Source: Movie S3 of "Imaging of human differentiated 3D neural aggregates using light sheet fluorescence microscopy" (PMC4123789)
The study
The authors build a light sheet microscope from open hardware and software and test it on 3D aggregates of neural cells differentiated from human cells in stirred culture, both fixed and live.

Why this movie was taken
It is part of the test of live functional imaging. Two differentiated neural aggregates were loaded with Fluo-4, an AM-ester calcium indicator (brighter when intracellular calcium rises), and embedded in agarose mixed with medium. No drug or stimulus is described. The system had no proper incubation chamber with CO2 control. Each frame is a maximum projection of five planes 2 µm apart (about 10 µm thick in total). Each plane has its own colour, so colour reports depth, not different markers; which colour is which depth is not stated. One panel; one frame every 6 s for 25 min. No clock or scale bar is seen in the frames checked. The paper uses midbrain-derived progenitor (hmNPC) and NT2 aggregates and does not say which is shown here.

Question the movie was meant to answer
Does the calcium signal of individual cells in the aggregates change over time, and if so where, when and in what pattern?

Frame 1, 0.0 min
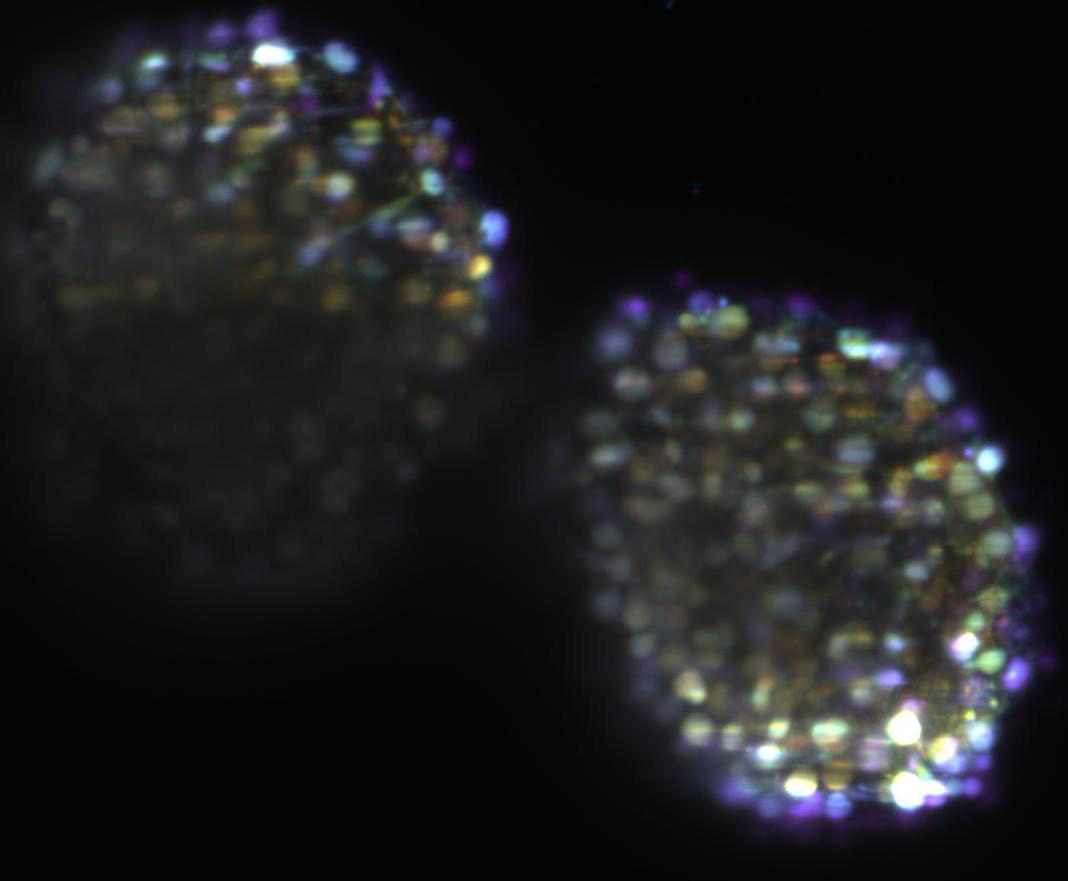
Each of these two aggregates is a ball of tightly packed human neural cells differentiated from progenitors. Such cultures typically mix neurons, astrocytes and remaining precursors, but Fluo-4 does not tell them apart. The AM ester crosses the membrane, and esterases trap the dye in the cytosol, where it brightens on binding calcium. Resting cells hold free calcium near 100 nM by pumping it out or into the ER; voltage-gated channels, transmitter receptors and store release let it rise briefly. With no stimulus described, the movie tests for spontaneous activity. Sampling every 6 s should catch slow glial or precursor transients and sustained rises, but blur or miss most brief neuronal spikes.

At the start, most cells show weak to moderate signal as rounded somata, while a few are very bright, clustered at one margin of the smaller aggregate. These may have high calcium, through activity or damage, or simply more dye; one frame cannot decide, because Fluo-4 is not ratiometric. In the other aggregate, a thin straight process runs inward from a bright soma near the rim, probably a neurite. The dim half of this aggregate begins about level with the top of the smaller one, so it probably lies in that aggregate's shadow if the light sheet enters from that side. Scattering and poor dye penetration probably add to this and darken the interiors, so dimness does not show that those cells are silent.

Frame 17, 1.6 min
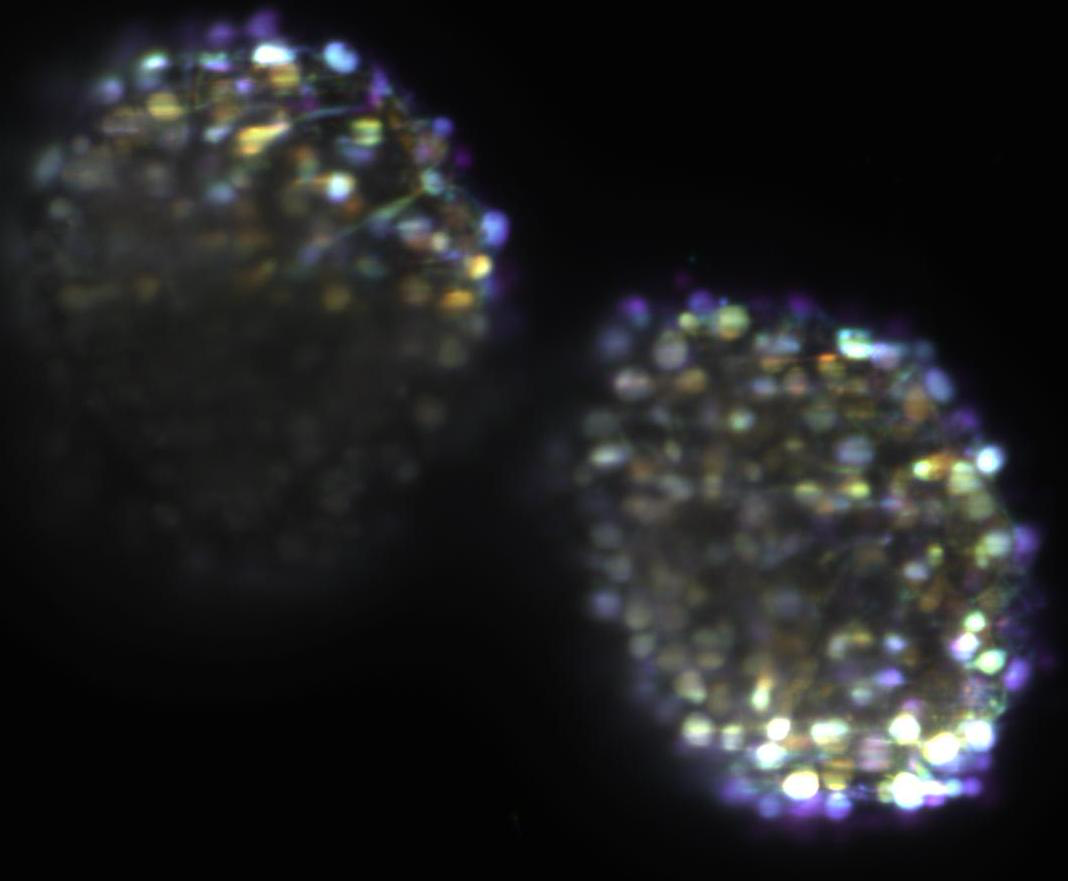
Fluo-4 signal is climbing in most cells at once, and a scattered minority add an abrupt rise of their own. About three quarters of the well-lit somata in both aggregates gain more than 5% in 1.6 min, typically about 10%, while the dim half of the larger aggregate gains about 4%. The climb is under way from the first minute, so it may reflect calcium loading driven by the imaging light, warming or handling, or AM ester still being converted to active dye; a general increase in light is less likely, because some cells do not follow it.

Several somata stand out from this ramp. One soma at the margin of the smaller aggregate and one near the upper rim of the larger rise by half or more, mostly within the last half minute, as if calcium had crossed a threshold for store release or entry. A curved process beside the latter soma becomes clearer with it. One very bright margin cell instead dims slightly, and the rim soma at the outer end of the straight process also begins to fade.

No wave passes from cell to cell. A slow ramp followed by a step fits store release and calcium entry in glia or precursors, but summed neuronal firing or early calcium stress remains possible.

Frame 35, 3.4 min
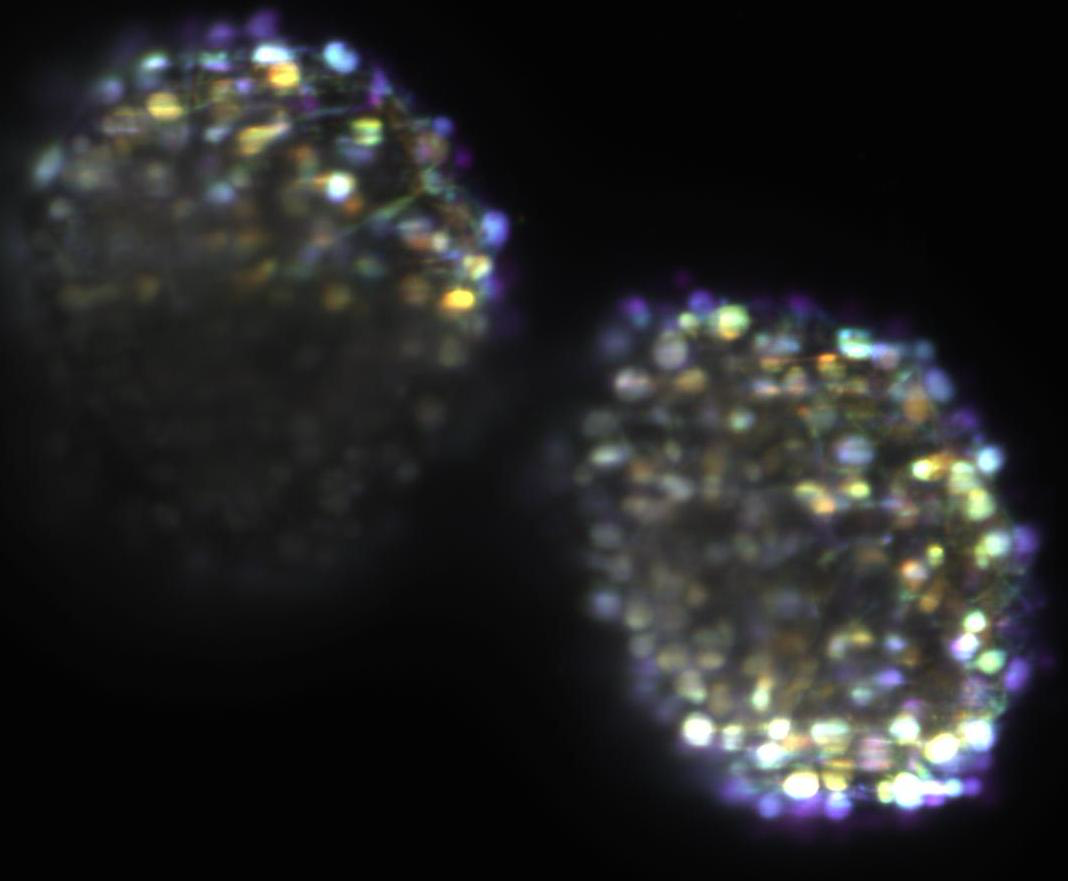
Most cells are still gaining Fluo-4 signal, and many now break out of that slow ramp with a calcium transient of their own. About two thirds of well-lit somata rise by more than 5% in this interval, and the dim half of the larger aggregate is climbing too. On top of this, a few dozen somata jump at different moments. In the larger aggregate, an elongated soma below the upper rim peaks near 1.7 min, then loses part of its signal within about half a minute and settles well above its starting level, and the curved process leading from it fades too. If they belong to one cell, pumps probably cleared part of the load. A soma nearer the rim brightens in the first minute and stays bright; another at the side margin brightens only late.

In the smaller aggregate, one rim soma brightens gradually, an interior cell jumps from about 2.8 min, and two near the side margin rise abruptly only at the end.

The rim soma at the outer end of the straight process keeps fading, by about a third since the start, while its neighbours rise. Dye loss through a failing membrane would explain this as well as calcium recovery.

Onsets are scattered, without a travelling wave. A ramp shared by most cells, topped by single transients, leaves general calcium loading, for example from light, as a serious possibility.

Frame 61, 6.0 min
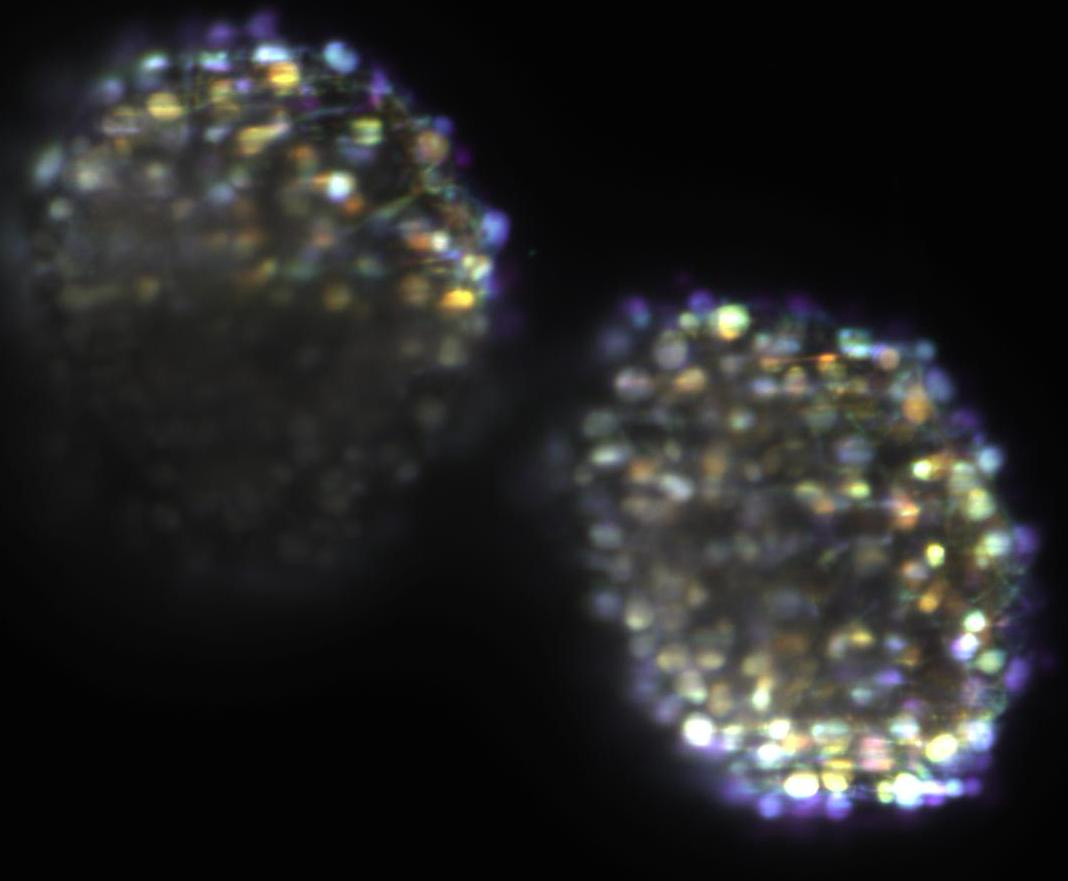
The shared climb is ending in the smaller aggregate while single-cell calcium transients remain frequent. There, about as many somata now lose Fluo-4 signal as gain it; in the larger aggregate most well-lit somata still rise, and nearly all visible somata in its dim half do. Just inside the smaller aggregate's side margin, one soma peaks near the start of the interval and fades over about a minute, while its immediate neighbour brightens. Such opposite behaviour side by side argues against bleaching or a lighting change as the main cause, and suggests that each cell reaches its own balance between calcium release or entry and pumping.

The interior soma that jumped at 2.8 min loses about a third of its signal. Another near the side margin jumps only between 5.6 and 6.0 min. In the larger aggregate, a soma near one side rim nearly doubles around 4.1 min and then drops back partway, and one near the opposite rim does the same more weakly near 5.3 min. A typical transient is about a minute wide and relaxes to a plateau above its starting level, so clearance is incomplete or the underlying load keeps growing.

Several very bright margin cells fade gradually, through recovery, bleaching or dye loss. Minute-scale signals fit glia or precursors, but unresolved neuronal firing remains possible. No wave links these cells.

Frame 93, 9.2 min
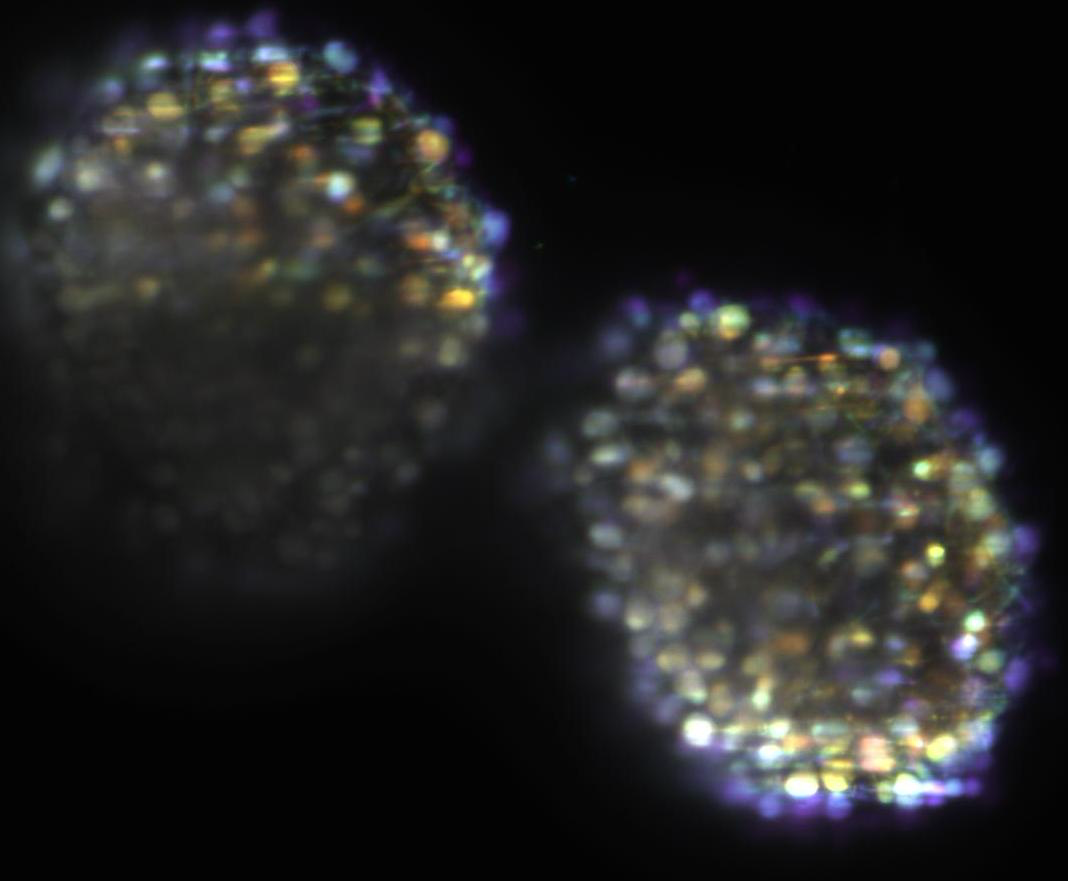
The two aggregates are now drifting in different directions, with fewer new transients. Half of the somata in the smaller aggregate lose more than 5% of their Fluo-4 signal, well-lit somata of the larger one are evenly split, and nearly every soma in its dim half gains, typically by 13%. Bleaching or dye loss may dominate where the light is strong, while the dim half still follows the climb that the lit cells showed earlier; a later response to less light is one guess.

Single cells still act alone. A soma just inside the smaller aggregate's side margin loses about a fifth of its peak signal within a minute after 6.0 min, then holds a plateau well above its earlier level. If it is the cell that jumped late in the previous interval, clearance was only partial. An interior soma brightens from about 7.6 min, peaks near 8.1 min at well over half above its starting level, and falls back within about a minute, a complete transient. A bright soma at the upper rim dims gradually.

In the larger aggregate, one side-rim soma and another deeper inside the opposite side gain signal, while the process near the rim dims.

Several very bright cells remain high, through sustained calcium or heavy dye loading. No wave or synchronous burst is evident.

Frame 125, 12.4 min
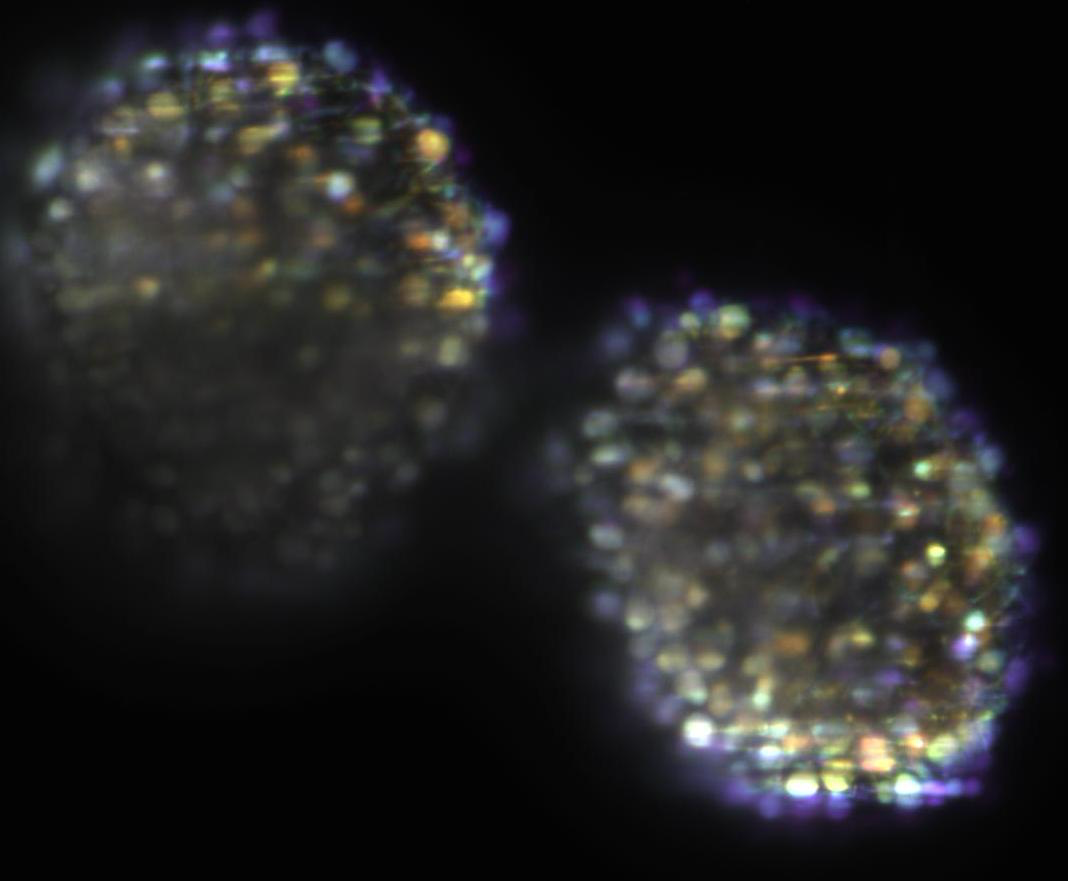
Cells in the two light environments continue to diverge, and only about a dozen clear calcium transients occur. More than half of the somata in the smaller aggregate lose over 5% of their Fluo-4 signal, whereas almost every soma in the dim half of the larger aggregate gains, again by about 13%. Bleaching could explain the broad loss, but not the gain, which needs rising calcium, more active dye or more light reaching those cells.

A bright soma at one end of the smaller aggregate's strongly labelled margin fades steadily through the interval, by about 15%, and many neighbours fade at nearly the same rate. A rim soma on the opposite side loses about a fifth. Losses this gradual do not separate calcium clearance from bleaching or dye leaking out.

Individual rises are easier to read. An interior soma of the smaller aggregate shows a transient near 11 min, and a soma at its side margin brightens sharply only near 12.4 min, so its duration is unknown. In the larger aggregate, a rim soma that had been climbing jumps around 10.8 min, then drops back to a level somewhat above where it was at 9.2 min.

The scattered timing again gives no sign of a wave or shared burst.

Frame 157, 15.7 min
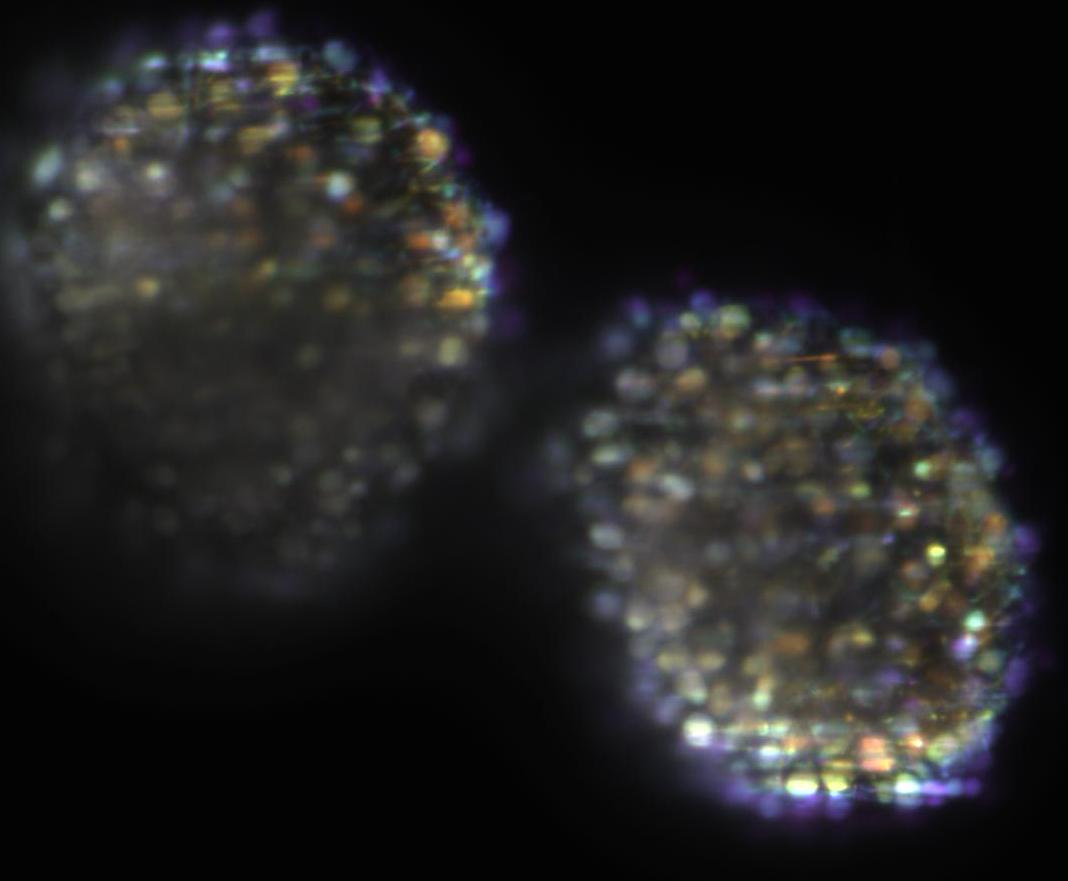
Calcium transients continue, and now more of them come from the larger aggregate, including its dim half. There, several dim somata brighten briefly between about 12.9 and 14.5 min; the clearest, near the far edge, gains about half its signal within a minute, from just before 14 min, and is falling back by 15.7 min. A rim soma of the same aggregate jumps by about a third near 13.5 min and recovers within two minutes, so comparing only the ends of the interval would hide it. An interior soma of the smaller aggregate also shows a brief transient near 14.8 min.

These events have the form seen in the lit cells several minutes earlier: a slow climb, then one transient about a minute wide. That fits cells reaching a release threshold later where less light, or less dye, reaches them, though it does not prove that light is the trigger.

Elsewhere, two thirds of the smaller aggregate's somata fade by more than 5%, including its bright margin and both members of the adjoining pair at the side margin, which decline together by about a tenth. A shared, smooth loss fits bleaching or dye export better than cell-by-cell clearance. No wave or shared burst appears, and neuronal spikes too brief for 6 s sampling cannot be excluded.

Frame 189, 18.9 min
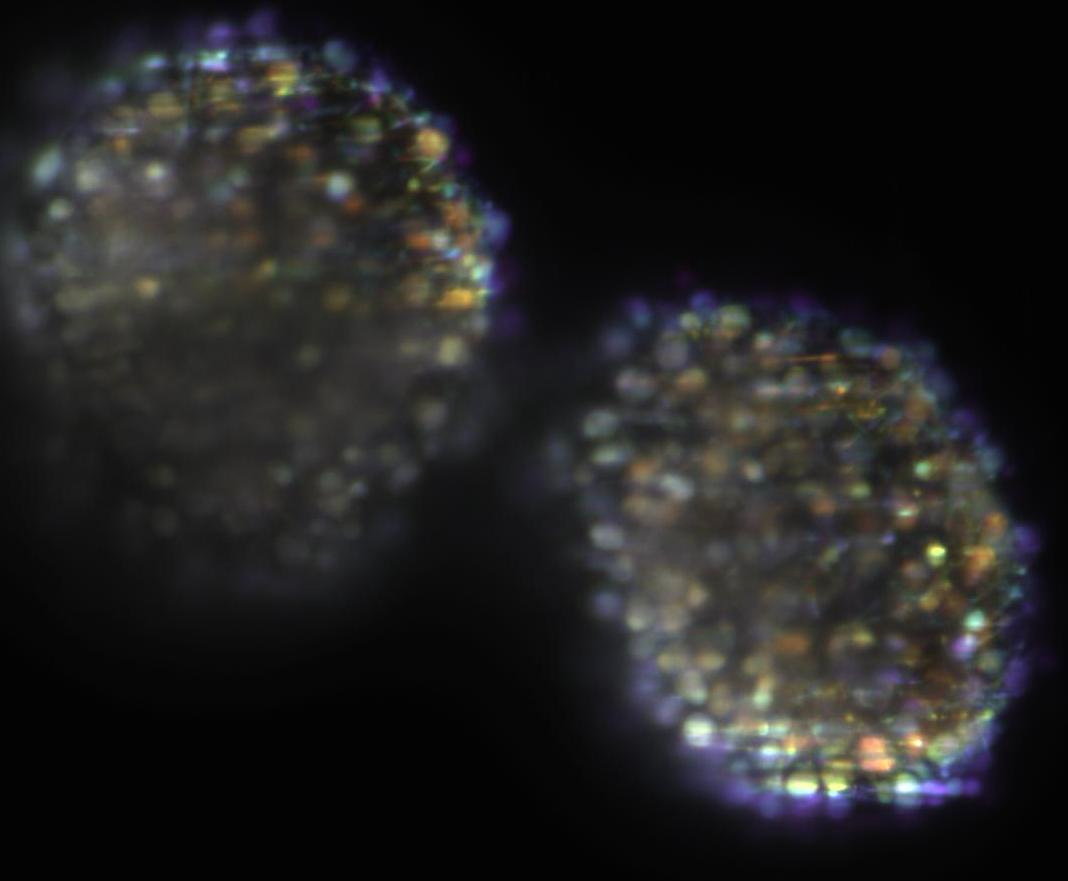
Clear transients are now few, but the slow drift has not stopped: most somata of the smaller aggregate fade by about 6%, while those in the dim half of the larger aggregate gain about 8%. Weak brief rises occur in a few of these dim somata near 17 to 18 min, and a soma at the larger aggregate's far side begins to brighten only at the end of the interval. The late responses thus come mainly from poorly lit cells.

In the larger aggregate, a compact spot smaller than a soma brightens abruptly from about 16.1 min and keeps rising, to roughly 1.6 times its earlier signal. It sits where the straight process had met the rim soma whose signal has since been lost, so it is probably a bead or swelling on that process. A bead could hold raised calcium or simply more dye-filled cytoplasm. In injured axons, swellings form without needing a rise in calcium (PMC9494812), so the spot does not by itself report calcium.

The adjoining pair at the smaller aggregate's side margin fades together by about a tenth, as bleaching or dye export would predict. Falling brightness does not rule out calcium overload, because dye loss can mask it, and brief neuronal spikes may be missed.

